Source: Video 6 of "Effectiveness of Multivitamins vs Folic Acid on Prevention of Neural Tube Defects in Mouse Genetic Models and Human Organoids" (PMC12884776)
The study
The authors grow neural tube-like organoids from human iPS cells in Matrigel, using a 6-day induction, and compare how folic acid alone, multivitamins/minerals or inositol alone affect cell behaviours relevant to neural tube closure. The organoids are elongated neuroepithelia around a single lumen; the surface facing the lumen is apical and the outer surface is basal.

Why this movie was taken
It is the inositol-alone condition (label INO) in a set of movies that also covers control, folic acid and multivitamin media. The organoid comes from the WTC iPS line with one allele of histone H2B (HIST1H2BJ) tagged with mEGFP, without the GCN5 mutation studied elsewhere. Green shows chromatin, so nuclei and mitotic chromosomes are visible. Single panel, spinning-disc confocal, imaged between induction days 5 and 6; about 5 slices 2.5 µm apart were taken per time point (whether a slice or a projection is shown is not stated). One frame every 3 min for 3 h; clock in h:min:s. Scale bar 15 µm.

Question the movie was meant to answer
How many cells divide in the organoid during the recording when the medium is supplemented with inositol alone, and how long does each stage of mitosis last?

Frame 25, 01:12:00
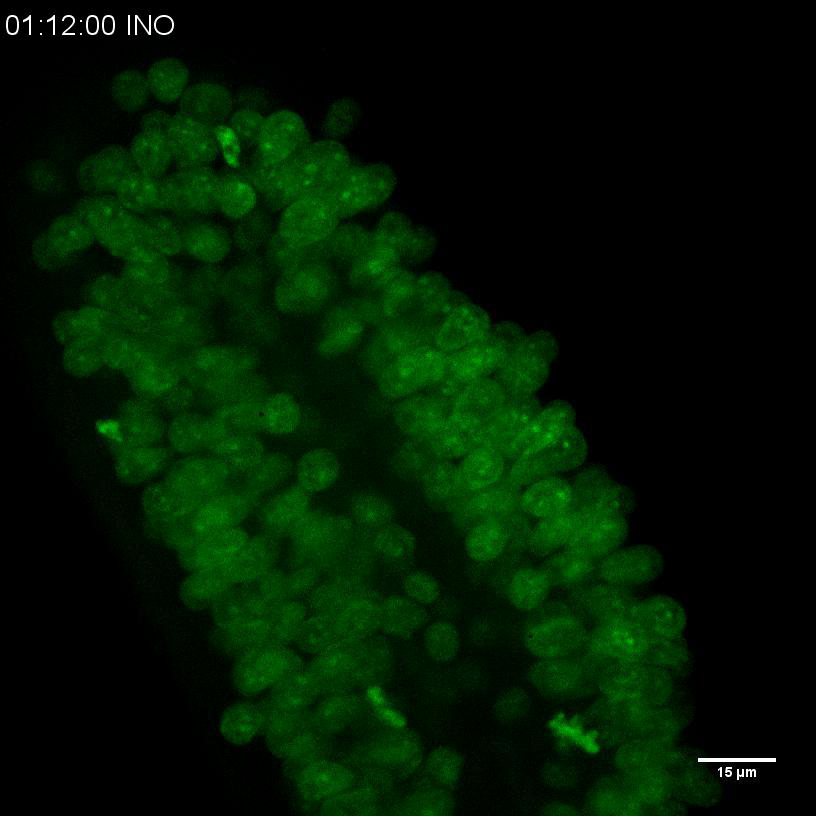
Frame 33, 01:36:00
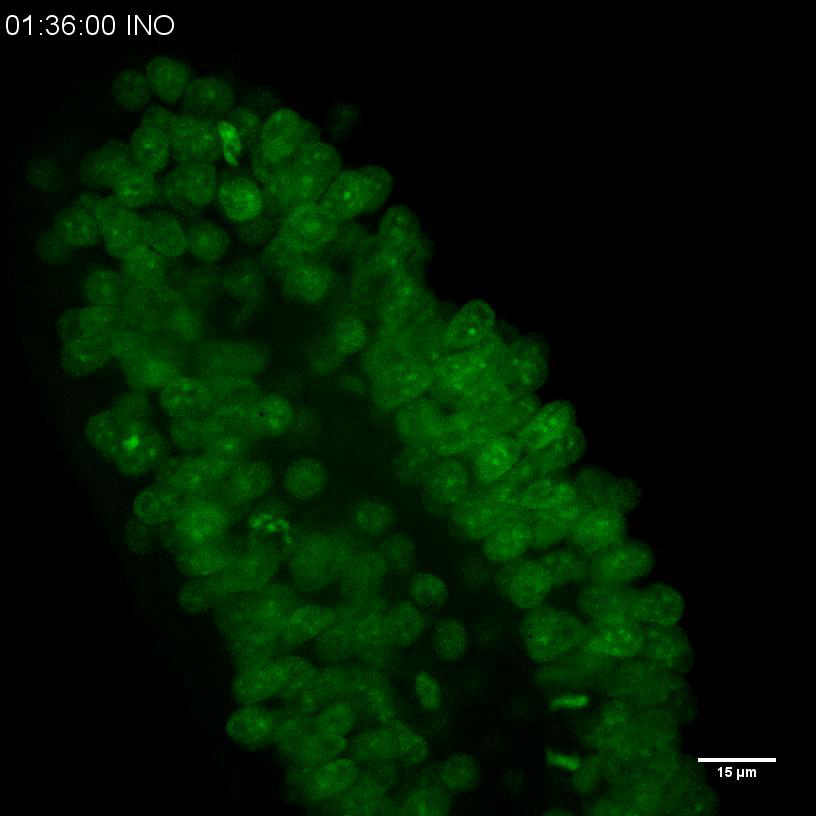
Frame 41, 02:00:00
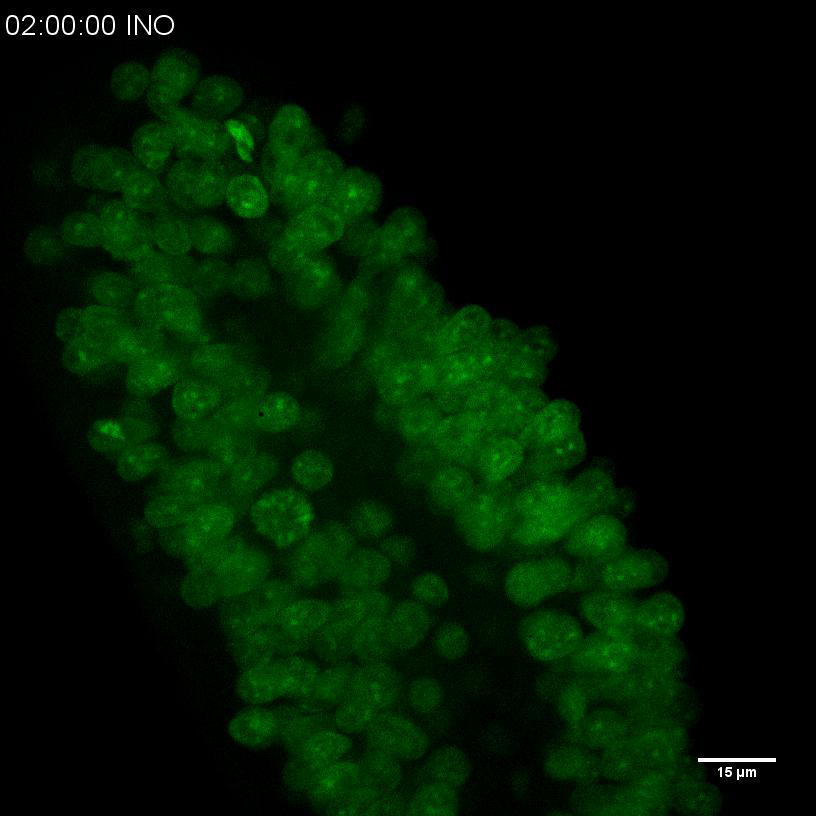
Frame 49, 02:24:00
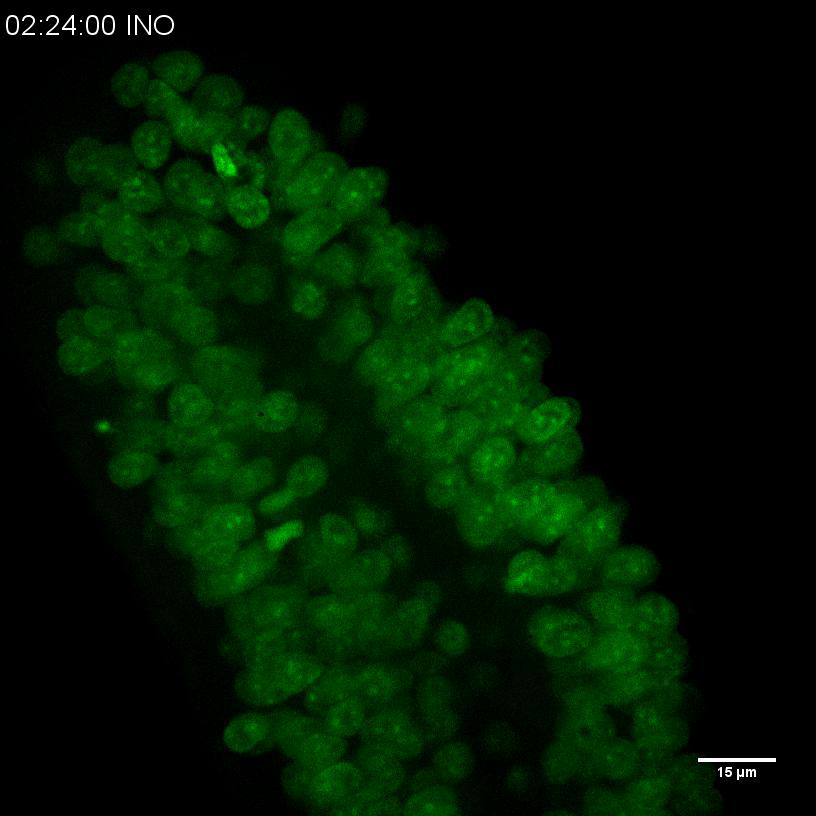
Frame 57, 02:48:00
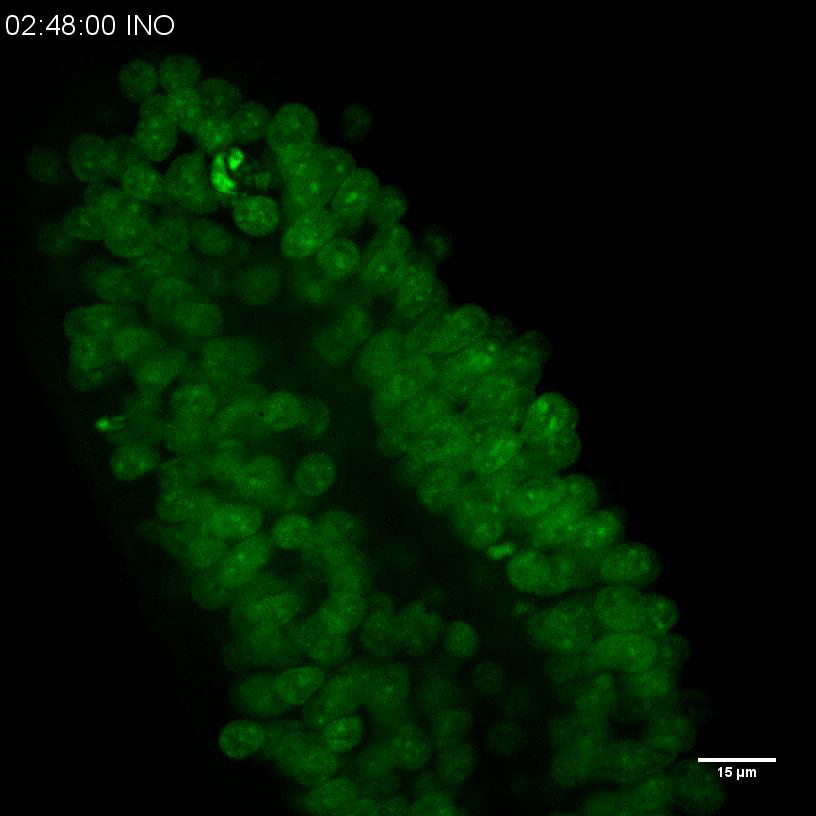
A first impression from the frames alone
A face-on metaphase plate tips over within minutes of anaphase. Seen: the chromosomes hold a round rosette from about 108 to 123 min, which suggests a spindle along the viewing axis. One frame later (126 min) they form a flattened oval of parallel strands, and by 132 min two sets lie apart in the image plane. If the spindle had stayed along the viewing axis, the sisters would have overlapped. Inference: the spindle probably turned through a large angle in about 3-6 min, around anaphase onset. The earlier rocking plate settled before it separated, so orientation here may be fixed very late.

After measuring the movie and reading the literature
Chromosome plates keep turning shortly before cells divide
In a human neural-tube organoid, one cell's disc of chromosomes seems to have turned from nearly facing the viewer to an oblique tilt within about six minutes before it split; three of seven other cells followed also turned clearly, as already known from rodent brain.

The decisive tests could not be run: there is no z stack, no spindle label and no faster sampling. Spindle rotation is therefore inferred from chromosome shape.

In one mitotic cell beside the lumen, chromosomes form a round rosette, flatten to an oval and separate into two sets. This is in the pixels. Aspect is 0.78-0.81 at frames 37-38, 0.88-0.89 at 39-41, 0.82 at 42 and 0.65 at 43; the split is clear at 44. Neighbouring nuclei remain matched (0.951-0.969), so a focal jump is unlikely.

The first reader assumed a large turn. Sisters reach only 8.3-9.3 µm in projection, against 10.7-13 µm in two side-on divisions at matched times, and the upper sister is dimmer. I infer an anaphase axis 45-50 degrees from the viewing axis and a turn of about 15-50 degrees. Frame 43 has two bands and may already be anaphase; the rosette may partly be late prometaphase. Little turning therefore remains possible.

Is this cell special? I followed 8 cells in three movies, chosen by eye. Four of 8 show a clear turn: the focal cell, the lower-right inositol cell, one multivitamin cell and one folic-acid cell. Two show a modest change, one was not measured, and one rosette apparently entered anaphase end-on without tipping. The multivitamin plate went from ring to bar in one frame (aspect about 0.93 to 0.4) and back towards a ring before anaphase; the folic-acid plate alternated bar, ring, bar, ring. The lower-right plate, read by eye, moved from about 145 to 168 degrees over its last three metaphase frames. My automatic fit was wrong there at two frames and is discarded. So the claim that it settled first is not supported, and anaphase-timed reorientation is not shown. Control, wild-type and mutant movies were viewed too sparsely to test.

The source paper reports final cleavage angles, counts and durations, not rotation; Figs 2 and 7 were not opened. The nearest paper opened tracks mouse progenitor plates at 3-min intervals and says they can rotate around the apico-basal axis. Another opened paper measures spindle rotation in cerebral organoids.

Verdict: the observation is confirmed, turning is probable but smaller than stated, late fixing of orientation is not shown, and the phenomenon is already known. What remains is one further example in a human neural-tube organoid.

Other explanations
1. Late prometaphase rosette, with congression rather than a turning plate. For: partial rings at 33-36, central gaps at 35 and 42, no edge-on plate ever seen. Against: diameter about 11 µm fits side-on plate lengths of about 10-11.6 µm. About 30% as a contributor; overlaps the best reading.
2. Plate already tilted, frame 43 early anaphase seen obliquely, little turning. For: two bands in 43, aspect 0.82 at 42 and 0.78-0.81 at 37-38. Against: 0.88 at 39-41 with anaphase at 45-50 degrees. About 20%.
3. Focal or stage shift. Against: neighbours matched. About 3%.
4. Directed reorientation timed to anaphase onset. For: timing in this cell. Against: MVM cell 1 and the FA cell swing both ways in metaphase; the top rosette did not tip. About 5%.
5. Inositol effect. Against: seen in FA medium; MVM also contains inositol, and untreated control was not tested. About 2%.

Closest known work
Nearest opened: PMC4112548 (Mora-Bermúdez 2014). Mouse cortical progenitors, plate orientation tracked at 3 min from metaphase to anaphase; spindles dynamically deviate, and plates 'can also rotate around' the apico-basal axis, citing Adams 1996 and Haydar 2003. Same: plates turning before anaphase in apical progenitors. Differs: mouse tissue. What is left as new is only another example in a human neural-tube organoid.
PMC12179144 (2025): opened. Spindle rotation rate measured in radial glia of cerebral organoids and in iPSCs; SAG increases it. Differs: tubulin label, 5-min frames, other organoid. Table S3 of the source lists SAG in the induction medium.
PMC6579107 (Adams 1996, 'Metaphase spindles rotate in the neuroepithelium of rat cerebral cortex'): not opened; title and id from the reference list in a check.
PMC6959978 (telophase correction, epidermis): abstract opening only; a later event.

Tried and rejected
Focus jump rejected for the focal cell; MVM frames 49-50 had neighbour correlation 0.951, the lowest of those checked; no neighbour check was made for FA. Thresholds 80-100 rejected as fragmenting the rosette. Cell B automatic angles rejected at frames 29 and 31: they disagree with a check, probably from a wrong component, and were not refitted. Cell A frame 1 (132 degrees) not used, as it may be prometaphase. Tipping fully into the image plane rejected. Tube alignment not supported. Inositol specificity not supported, control medium untested. No call remained to open Adams 1996, Fig 2 or Fig 7.

